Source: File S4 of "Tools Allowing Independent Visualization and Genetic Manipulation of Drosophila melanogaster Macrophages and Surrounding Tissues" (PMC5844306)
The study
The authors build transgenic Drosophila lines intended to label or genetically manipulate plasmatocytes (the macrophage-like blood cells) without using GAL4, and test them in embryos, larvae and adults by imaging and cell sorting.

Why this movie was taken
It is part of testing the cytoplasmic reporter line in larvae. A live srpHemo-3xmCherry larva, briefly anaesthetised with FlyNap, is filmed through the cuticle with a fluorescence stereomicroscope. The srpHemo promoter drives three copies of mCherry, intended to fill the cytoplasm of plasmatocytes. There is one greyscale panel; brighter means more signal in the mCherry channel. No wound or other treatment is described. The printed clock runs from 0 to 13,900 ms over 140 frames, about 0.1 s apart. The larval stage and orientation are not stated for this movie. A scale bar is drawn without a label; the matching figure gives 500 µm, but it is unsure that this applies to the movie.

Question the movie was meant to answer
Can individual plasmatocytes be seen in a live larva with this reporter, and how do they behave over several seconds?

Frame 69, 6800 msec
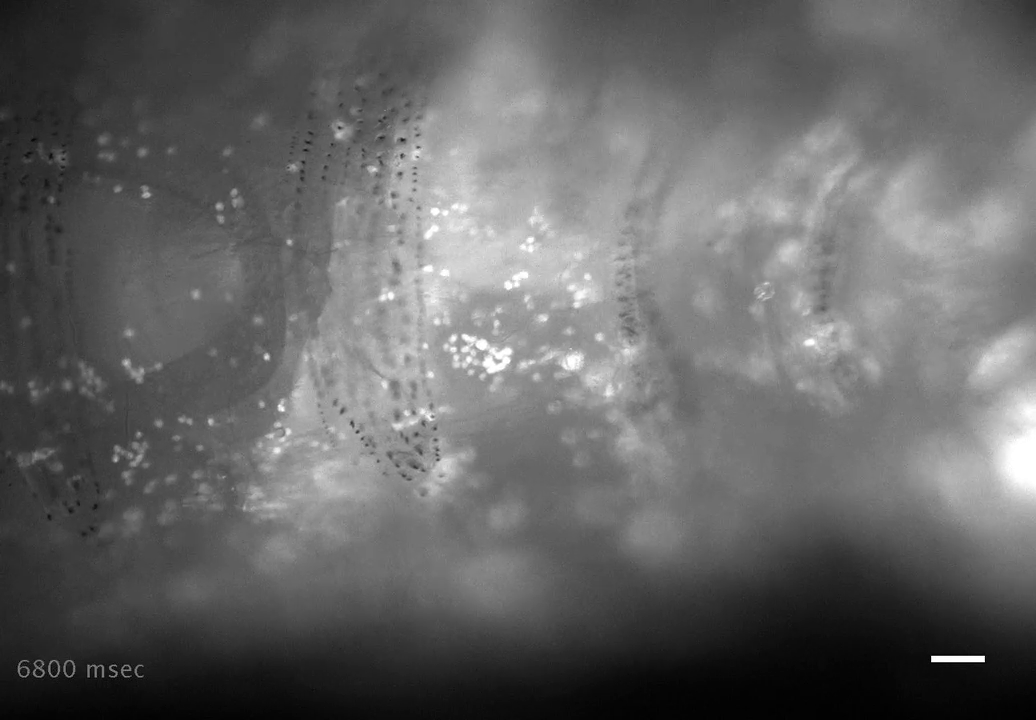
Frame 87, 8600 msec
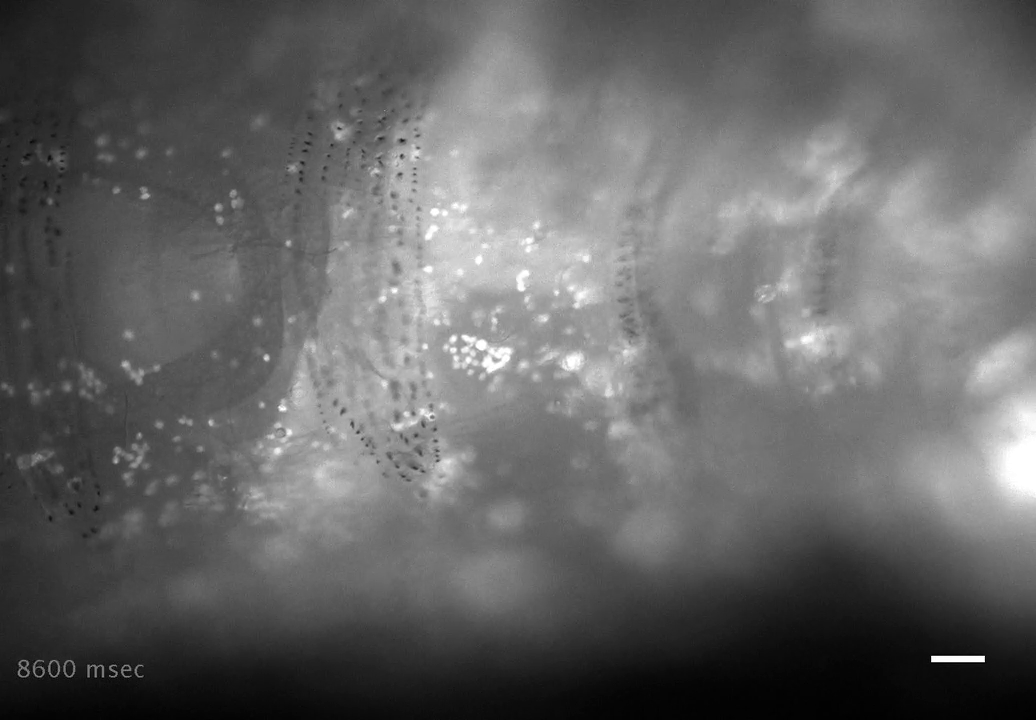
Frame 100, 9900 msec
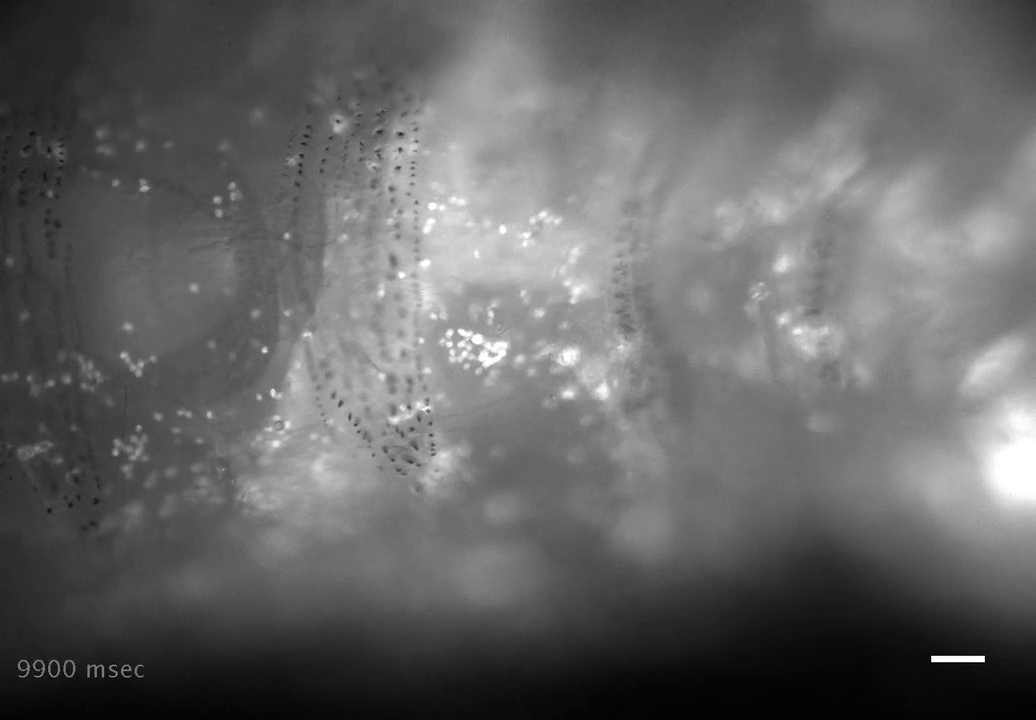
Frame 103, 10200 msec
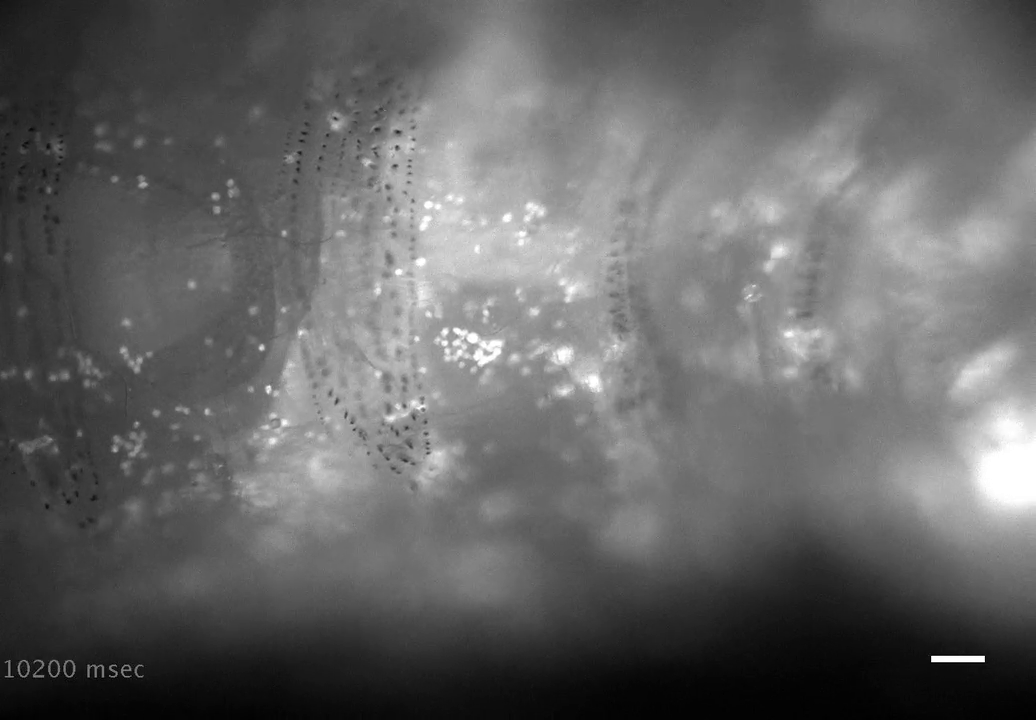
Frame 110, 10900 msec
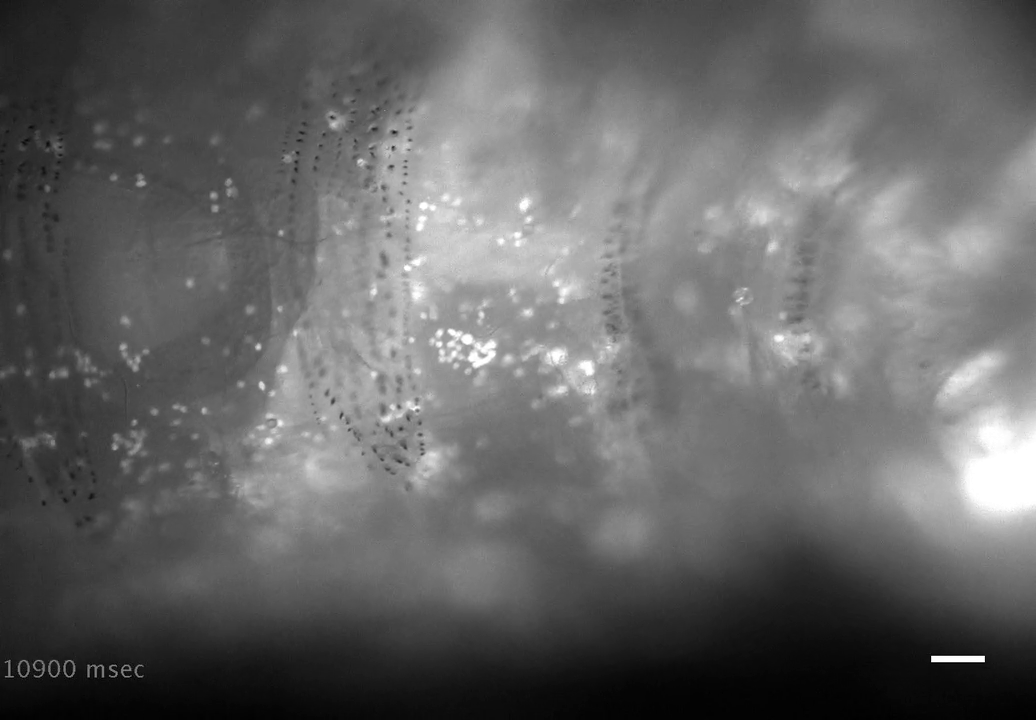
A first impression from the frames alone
A bright internal structure at the body end swings across the body, roughly opposite to the plasmatocyte stream. Frames: judged by eye, the oval body and glow move across the body toward the cluster's side from about 6800 to 10,900 ms. They pause near 11,000 to 11,800 ms, then swing back by roughly two to three cell widths by 13,900 ms. The ring-shaped cuticle mark barely moves sideways. Plasmatocytes beside the far row run away from the cluster while the structure moves one way. They thin out or slacken around its turning point and run backward after it has turned. A smaller backward swing around 3700 to 6300 ms overlaps the earlier opposite drift. Inference: a moving organ or body end could displace hemolymph, giving a driver that the notes lacked when they judged only the denticle-bearing wall. With only one or two cycles, chance or a shared cause such as turning of the animal remains possible.

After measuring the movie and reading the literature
Body end swings; blood cells reverse just once
In a lightly drugged fly larva one end of the body swings and shortens, and nearby drifting blood cells turn back once soon after, but in two earlier shortenings they did not, so the swing does not generally predict or drive their motion.

The movie shows a lightly anaesthetised larva whose loose plasmatocytes drift across the body while most others stay attached to the wall. The reader saw a bright structure beyond the far denticle row swing opposite to those cells and suggested that it could displace hemolymph.

Against that first: structure and cells are not regularly opposed. Signs are opposite in 52 of 90 frames and in 4 of 7 windows, and over frames 1-122 the correlation is 0.03, whereas a synthetic coupled trace gave -0.88 in the same test. Cells surge near frame 21 with no matching swing.

The swing itself is real. The oval body moves 14 px toward the cluster's side at frames 98-110 and returns 29 px at 123-140; the glow agrees. Most of this survives subtraction of the local wall and of a whole-animal fit.

One reversal is also real. Beside the far row 28 of 30 tracks beginning before frame 119 run away from the cluster, and 4 of 4 beginning later run back. The direction holds with row 3 as reference (25 of 26, then 2 of 2) and without stabilisation (24 of 27, then 1 of 1). With a looser detection threshold only 3 of 5 late tracks run back. Elsewhere a single central cell reverses. These late counts are small, and fast return is secure only from about frame 128-130; other cells still run the old way up to 126.

What the reader missed is that the wall is not passive. As the structure swings back, the segment between the second and third rows shortens from 188 to 170 px while its neighbour changes by 3 px. The simplest account of the swing is that the larva flexes this end. Flexion may have turned the cells too, since they turn within a second of the largest shortening. But of three shortenings only one was followed by reversal, and shortening does not predict cell speed earlier. Muscle action and pressure are untested, and the heart cannot be seen, so an independent flow change is at least as likely.

The nearest known result I opened is in adult mosquitoes, where abdominal contractions speed hemolymph outside the heart (PMC2944847); larval head sweeps by asymmetric contraction are also known (PMC3156121). The source paper says that the movie makes fluid flow detectable, and Figure 2B shows one floating group moving up. The passages read mention neither swing nor reversal. The other two movies opened cannot test it. What remains is one reversal in one animal, near an ordinary body movement.

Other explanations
1. The moving organ itself pushes hemolymph (the reader's proposal). For: opposite signs in 4 of 7 windows. Against: 3 of 7 the same; r=0.03 before frame 123; fast surges near frame 21 and at 76-92 with almost no oval motion. About 10% for the reversal.
2. Independent flow change (heart, distant body movement) that fell near the flexion by chance. For: reversal in only 1 of 3 shortenings; no correlation before 123; central and row-2 lanes surge together at 80-92 when the oval barely moves (lane correlation 0.64). Against: the single reversal follows the largest shortening. The dorsal vessel is not visible, so a heartbeat change cannot be tested. About 50% for the reversal.
3. Whole-animal rotation or stage drift explains the swing. Against: residual -25 px after a similarity fit; row 2 and the cluster move the other way. Below 5% as the full account.
4. Tracking, compression or focus artefact. Frames 1-18 have the oval template clipped at the image edge and are heavily compressed. Late oval match scores are 0.92-0.98 and the glow agrees; fast downward cells survive ring-locked, row-3-locked and unstabilised tracking, but in small numbers. Below 5% for swing or reversal; the exact onset at 125 could well be artefact.

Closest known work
Nearest opened: PMC2944847, adult mosquitoes: ventral abdominal contractions raise extracardiac hemolymph speed (lateral median 269 to 392 µm/s) and drive it in a set direction. Same: body-wall contraction and particle-tracked flow outside the heart. Differs: adult mosquito, injected beads, rhythmic, many animals, contraction-flow link shown. Left as new: only one reversal of labelled plasmatocytes in one Drosophila larva, cause untested.
PMC3156121 (opened): Drosophila larvae sweep the head by asymmetric contraction of anterior segments. Same: segment shortening with lateral swing, if this is the head end. Differs: no blood cells in the passages read.
PMC6465363 (opened): beetle abdominal movements create pressure differences between regions; the gut may translate. Differs: pressure data, no cells.
PMC5027632 (opened): mosquito larvae, intracardiac flow anterograde only. Differs: species, no body-bend flow in passages read.
PMC4357286 (opened): rolling larvae between cover slides forces sessile hemocytes into circulation; no flow measurement in passages read.
PMC9199175 (opened): words searched gave no match.
Nine title/abstract searches (17, 18, 21-23, 29-32) gave no Drosophila larval paper relating blood-cell flow to segment contraction; such a search cannot show that none exists.

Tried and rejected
Lagged cross-correlation of oval and cell velocity, -12 to +12 frames, by period: sign not consistent. Whole-animal fit as full explanation: rejected by residuals. Segment shortening as general predictor of flow: fails before frame 123 and reversal occurs in 1 of 3 episodes. My earlier reading that backward flow starts at 125 together with the swing: withdrawn, because that slow track does not survive other reference frames and other cells still go up at 119-126. Upper/lower shortening as proof of one-sided bending: tracker fails after 128. Head or tail identity: right-hand denticle rows look narrower, which would fit thorax/head at right, not settled. Identity of the bright structure: not settled. Control movies S5, S6: unsuitable. The reader's earlier 3700-6300 ms opposite drift: beside the far row, cells and oval both go up at 39-48.

